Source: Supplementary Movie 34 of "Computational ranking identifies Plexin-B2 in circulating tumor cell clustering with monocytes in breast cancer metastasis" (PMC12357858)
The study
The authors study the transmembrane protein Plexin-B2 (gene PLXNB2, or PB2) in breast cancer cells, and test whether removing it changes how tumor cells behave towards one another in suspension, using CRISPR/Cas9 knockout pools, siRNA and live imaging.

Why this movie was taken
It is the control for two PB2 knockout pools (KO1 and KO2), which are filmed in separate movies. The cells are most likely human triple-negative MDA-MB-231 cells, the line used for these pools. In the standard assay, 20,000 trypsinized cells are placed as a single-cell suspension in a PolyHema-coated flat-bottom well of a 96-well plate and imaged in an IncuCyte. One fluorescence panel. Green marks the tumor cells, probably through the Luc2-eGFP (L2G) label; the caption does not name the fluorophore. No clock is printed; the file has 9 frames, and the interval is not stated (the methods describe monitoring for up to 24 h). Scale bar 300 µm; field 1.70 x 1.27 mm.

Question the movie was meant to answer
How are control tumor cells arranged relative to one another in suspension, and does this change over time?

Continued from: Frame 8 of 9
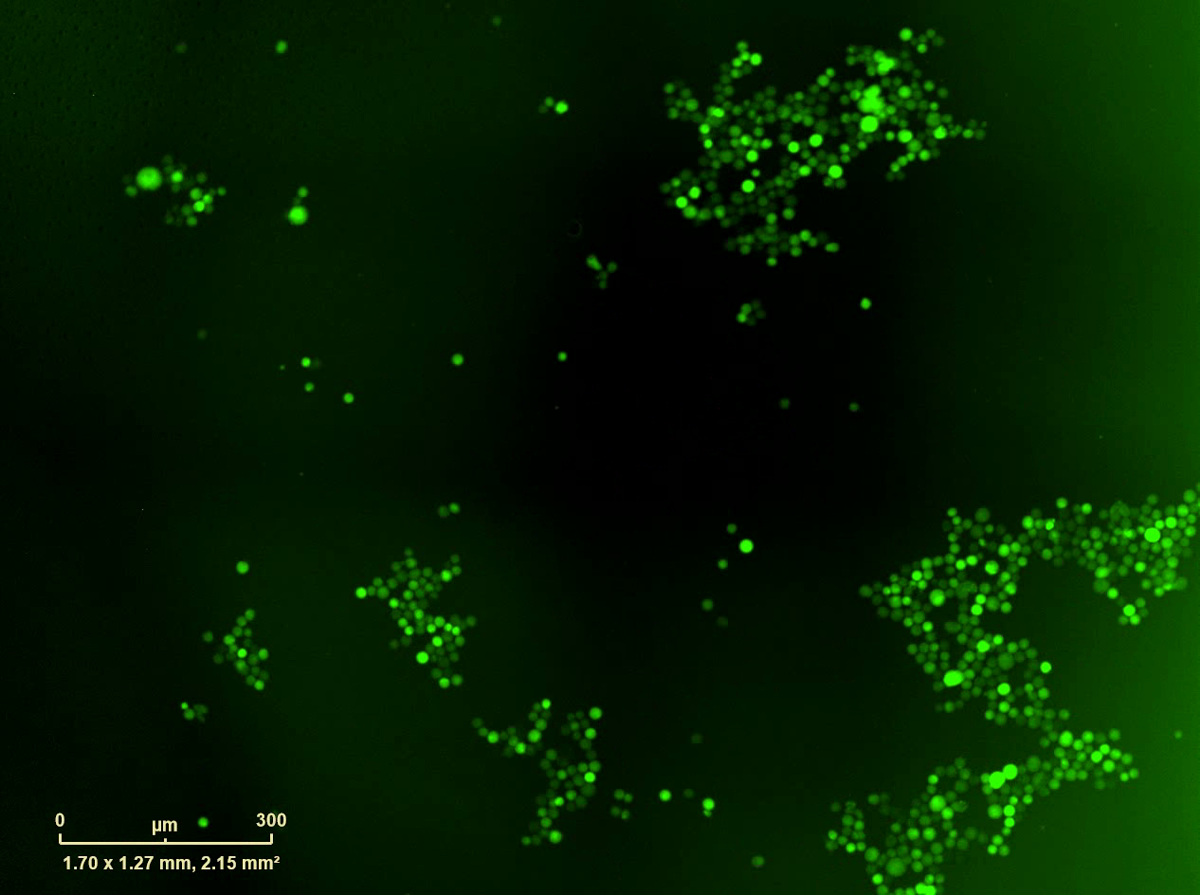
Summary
Detached, rounded tumor cells build multicellular assemblies by collision and lasting contact. Without a substrate to crawl on, they are probably carried together by medium flow, while surface adhesion keeps some contacts. The interval is unstated, so times are frame numbers; frame 9 repeats frame 8, so the movie has eight time points.

In frame 1, several hundred cells are mostly single. By frames 2–3 they form loose groups, the largest about 15–20 cells, and some keep the same members in place. In frames 4–5 groups join, but some assemblies lose members, so early attachments are partly reversible or only co-drift. In frame 6, a raft of about 25 cells and small groups of four keep their arrangement while transported, which favours real adhesion. By frame 7, branched networks of roughly 125–180 cells replace the scattered rafts, partly through cells entering the view. In frame 8, two join into a nearly continuous assembly of close to 300 cells, while the upper network sheds an arm that probably travels about 770 µm whole and meets another group. Networks bend, fold and break, but their cells stay round, so joining outpaces compaction.

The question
Control cells change from a mostly single-cell suspension (frame 1) to small groups (frames 2–3), rafts (frames 4–6), then large branched networks with few singles between them (frames 7–8). Cells without a close neighbour fall from about 56% to 6%, and those in groups of ten or more rise from none to about 86%. The movie answers the descriptive question clearly. It only partly shows why. Transport with kept neighbours (frames 5–8) supports adhesion, but flow supplies the encounters, and cells enter from outside the view at frame 7, so cluster growth here is not a pure measure of adhesion. It cannot show that Plexin-B2 is needed. In the KO2 movie the share of cells in groups of ten or more is similar through frame 6 (about 40% in both) and lower at frame 7 (about 56% against 81%), when this control field gains cells; the KO1 movie loses focus from its fourth frame. One field of each cannot settle the comparison; replicate wells matched for cell density and flow could.

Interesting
1. Some groups stay nearly in place while others travel hundreds of micrometres. The two neighbouring upper-left groups barely move from frame 3 to frame 8 and grow little. They may be held by coating defects or sit in slower flow. The contrast is clear, the cause uncertain. Tracer beads, gentle rocking and recoated wells would separate these.

2. Networks remain open, and their bonds seem unequal: parts turn or break away while their inner cell order survives. Cells may stick on contact without strong tension across the whole. I am confident of the openness, less of the mechanism. In other work MDA-MB-231 aggregates lacked E-cadherin yet were compact by day 3 and tighter by day 7 in low-attachment wells [PMC9394479], so this movie may simply end too early. Longer filming, myosin inhibition, actin imaging and controlled shear could test it.

3. Unusually large cells sit in several early groups, which suggests seeding by their bigger surface. But one leaves its group between frames 2 and 3 while the small cells stay together, another separates from a raft by frame 6, and others are alone. Chance or leftover clumps could explain the association, so confidence is low. Sorting by size and DNA content, then mixing sorted cells at known ratios, would test seeding.

